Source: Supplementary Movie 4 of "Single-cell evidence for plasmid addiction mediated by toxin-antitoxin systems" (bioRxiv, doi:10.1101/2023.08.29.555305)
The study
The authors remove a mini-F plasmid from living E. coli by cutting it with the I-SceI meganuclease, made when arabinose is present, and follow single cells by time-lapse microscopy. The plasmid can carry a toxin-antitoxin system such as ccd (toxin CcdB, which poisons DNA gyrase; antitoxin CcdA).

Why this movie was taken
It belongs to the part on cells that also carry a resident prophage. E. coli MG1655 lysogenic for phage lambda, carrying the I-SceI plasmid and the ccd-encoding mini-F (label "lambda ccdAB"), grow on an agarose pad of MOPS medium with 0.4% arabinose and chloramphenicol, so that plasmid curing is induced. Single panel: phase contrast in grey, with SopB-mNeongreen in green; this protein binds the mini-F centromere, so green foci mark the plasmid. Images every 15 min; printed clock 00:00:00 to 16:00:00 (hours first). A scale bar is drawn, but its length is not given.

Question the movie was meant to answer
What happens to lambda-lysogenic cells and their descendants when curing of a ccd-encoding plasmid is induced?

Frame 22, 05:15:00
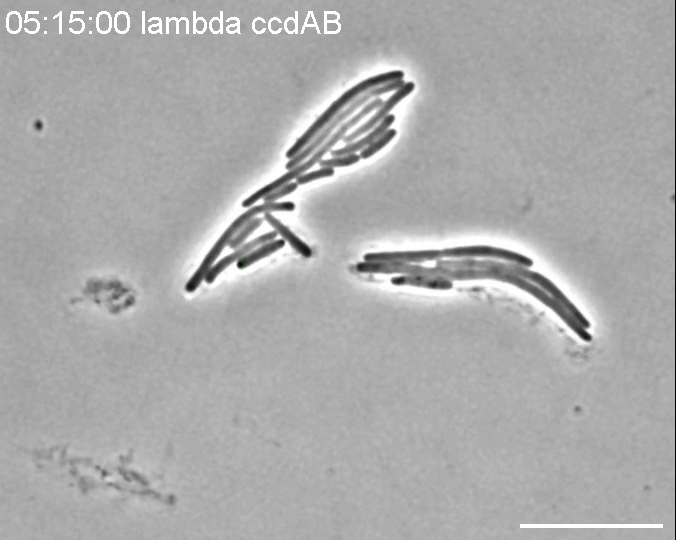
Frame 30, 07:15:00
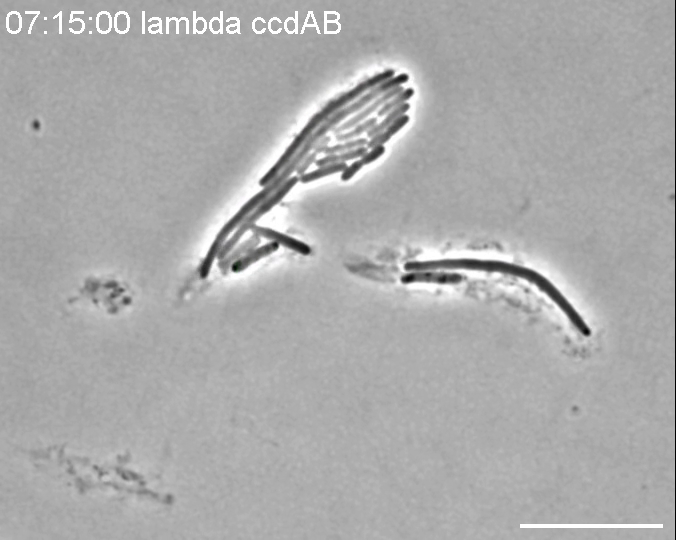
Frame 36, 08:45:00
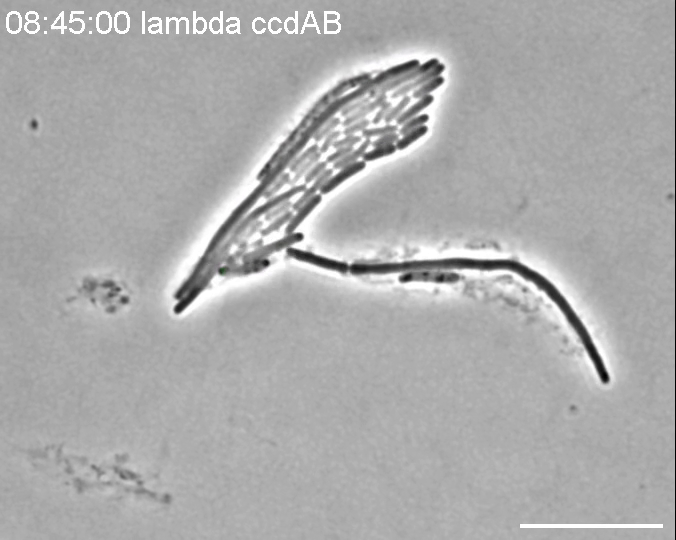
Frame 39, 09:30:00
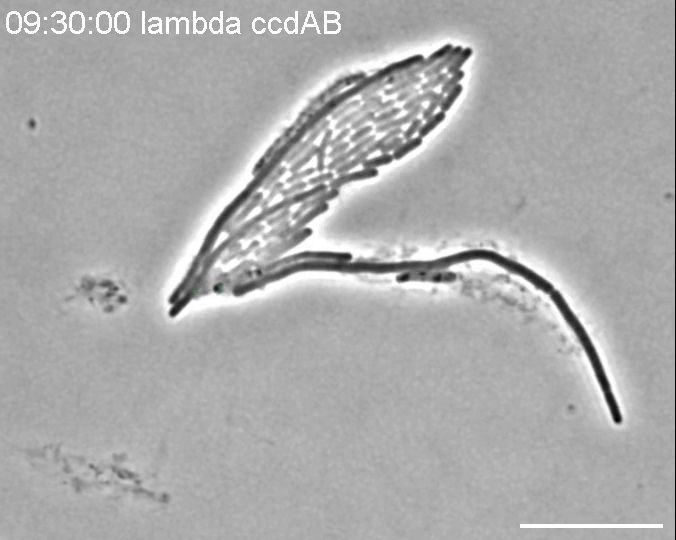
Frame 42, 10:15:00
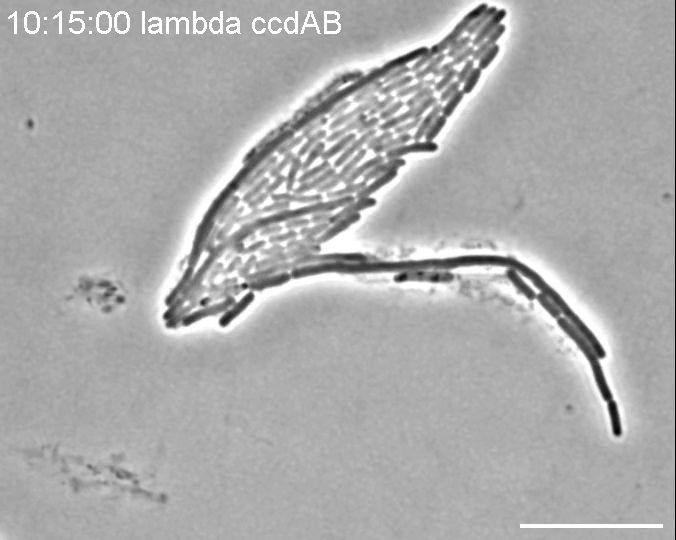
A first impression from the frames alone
A lysogen filament halts for over an hour, restarts growth and is cut into many rods after its close relatives have lysed. Seen: all but one filament of this group vanish by about 06:00. The remaining filament's two ends hold the same positions from about 06:15 to 07:15. Both ends then advance by 07:45, the cell divides near one end at 08:30-08:45, and it divides at several sites by 10:15. Against the fixed granular rod, the end facing the upper lineage advances clearly more than the far end, and the first septum forms near that same end. Known: SOS can be reversed before lambda commits to lysis, and SOS filaments often divide near a pole. Inference: this is a slow return from deep gyrase poisoning, or an aborted or lost prophage. It is unusual because close relatives lysed while this cell survived and founded a lineage. A small retreat of the far tip between 05:45 and 06:15 is probably a longer neighbour lysing, but brief shrinkage is not excluded.

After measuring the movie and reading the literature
Poisoned bacterium pauses 90 minutes, then revives
In one movie, one virus-carrying bacterium that had lost its plasmid stopped lengthening for about 90 minutes, then restarted and split into many normal-looking cells; why it stopped is untested.

What cannot be tested comes first: the movie has no SOS, nucleoid or phage reporter, so why this cell stopped and whether it kept its prophage are unknown. The finding is one cell in one movie.

When E. coli loses a ccd plasmid, leftover CcdB toxin poisons gyrase. In cells that carry lambda, the damage wakes the prophage and most cells burst. One filament here stopped, waited and came back.

The observation is sound. After drift correction, the isolated filament measured 208-210 px in six consecutive frames, 06:00-07:15. It then reached 341 px by 08:30, doubling in about 97 min. Stricter thresholds shorten it to 164-183 px in frames 25-28 because its left end is pale, but the tip position is steady. Earlier frames, read by eye, show about 9-10% growth per frame until 05:45, so the halt was probably about 90 min; 75 min is firmly traced. The suspected shrinkage is not real: the longer tip belonged to a neighbour that lysed. Rods in the nearby colony kept dividing, so the pad had not stalled. The end facing the upper lineage advanced 88 px against 40 px, the first septum formed near it, and later septa produced rods.

The filament also darkened late in the halt, before elongating (grey 59.9 to 50.8, frames 27-30). Regained mass or turgor is an inference; a local focus change is not excluded.

The halt began in the interval in which a touching sister lysed. That invites a causal reading, but the count is against a general one: 2 halts in 5 exposures examined. An upper-colony filament halted too, permanently. The survivor had grown through two earlier lyses, and a left-colony filament kept advancing beside another. Coincidence is likely enough.

The best explanation, at about 60%, is ordinary: damage repair in a lysogen that never committed to lysis. It fits the paper's data, but does not itself predict the abrupt stop. Lambda empty-vector cells showed no filaments or lysis in sampled frames. Non-lysogen ccd filaments recovered into rods with no obvious pause, though I did not trace them.

The paper reports the outcome: 25.3% of 150 lambda ccd cells live (Fig. 4B), and non-lysogen division plateaus then resumes (Fig. 3B). It shows no elongation pause in what I read. Gyrase-drug survivors that filament under SOS and septate at many sites are known (PMC6414640). What is left is a single, clean elongation pause in a lysogen survivor. Tracing many survivors, lysogenic and not, with SOS and phage reporters would test its cause.

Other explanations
1. Transient injury or inhibition from a touching cell's lysis (lysate, endolysin, phage adsorption, loss of support): about 12%. Count: 2 halts in 5 filament-by-neighbour-lysis exposures examined. Halted: the survivor at frames 24-25, and an upper-colony filament at 24-25 (straight end-to-end lengths read by eye, in enlarged px: 448, 491, 494, 501, 494, 476 at frames 23-28; later granular, never resumed). Not halted: the survivor itself at 21-22 and 22-23, and a left-colony filament at 25-26. The exposures were chosen by eye, so 2 of 5 is not a rate. The count speaks against a general effect.
2. Aborted lambda induction or prophage loss: about 15%. For: close relatives lysed. Against: no reporter; one lysing sister was still extending in the frame before it lysed, so a long halt was not its prelude.
3. Pad-wide stall, focus, drift or repeated-frame artefact: under 3%.
4. Hidden overlap or swapped cell: under 2%; the filament is isolated.
Remainder: unknown cause. The darkening may be regained dry mass or turgor (inference); local focus or halo change is not excluded.

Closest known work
Nearest, PMC6414640 (opened at matching passages): 17 ofloxacin persisters of E. coli filament under SOS, then septate at many sites and give normal cells, requiring RecA and SOS. Same gyrase-damage recovery; differs in external drug and no described lysogen. What is left as new: one lysogen survivor with a complete elongation pause before recovery.
PMC10899753 (published source, opened at passages): same system, survivors and resumed division; no elongation halt in those passages.
PMC10410211 (opened, one passage): ciprofloxacin filament survival; no pause in that passage.
PMC13196028 (opened at passages): phage lysate raises growth of surviving lysogens, opposite to a lysis-triggered halt.
PMC8902688 (abstract only): lysate can suppress or promote E. coli growth, in cultures.
PMC13483925 (abstract only): phage VP882 induction can arrest host growth; different phage and host.

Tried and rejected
A fixed-threshold skeleton gave false length changes in frames 25-30 because the pale left end fell below threshold; replaced by a traced centreline at threshold 115, which lower thresholds do not match in frames 25-28. A fixed-centreline intensity profile jumped onto the granular rod and was discarded. Automatic upper-colony area was too noisy as a growth control and fell at times because of lysis; visible divisions were used instead. The automatic left tip in frames 22-24 failed. A left-colony rod also stays put in frames 26-34 but was not clearly growing before, so it is not counted.

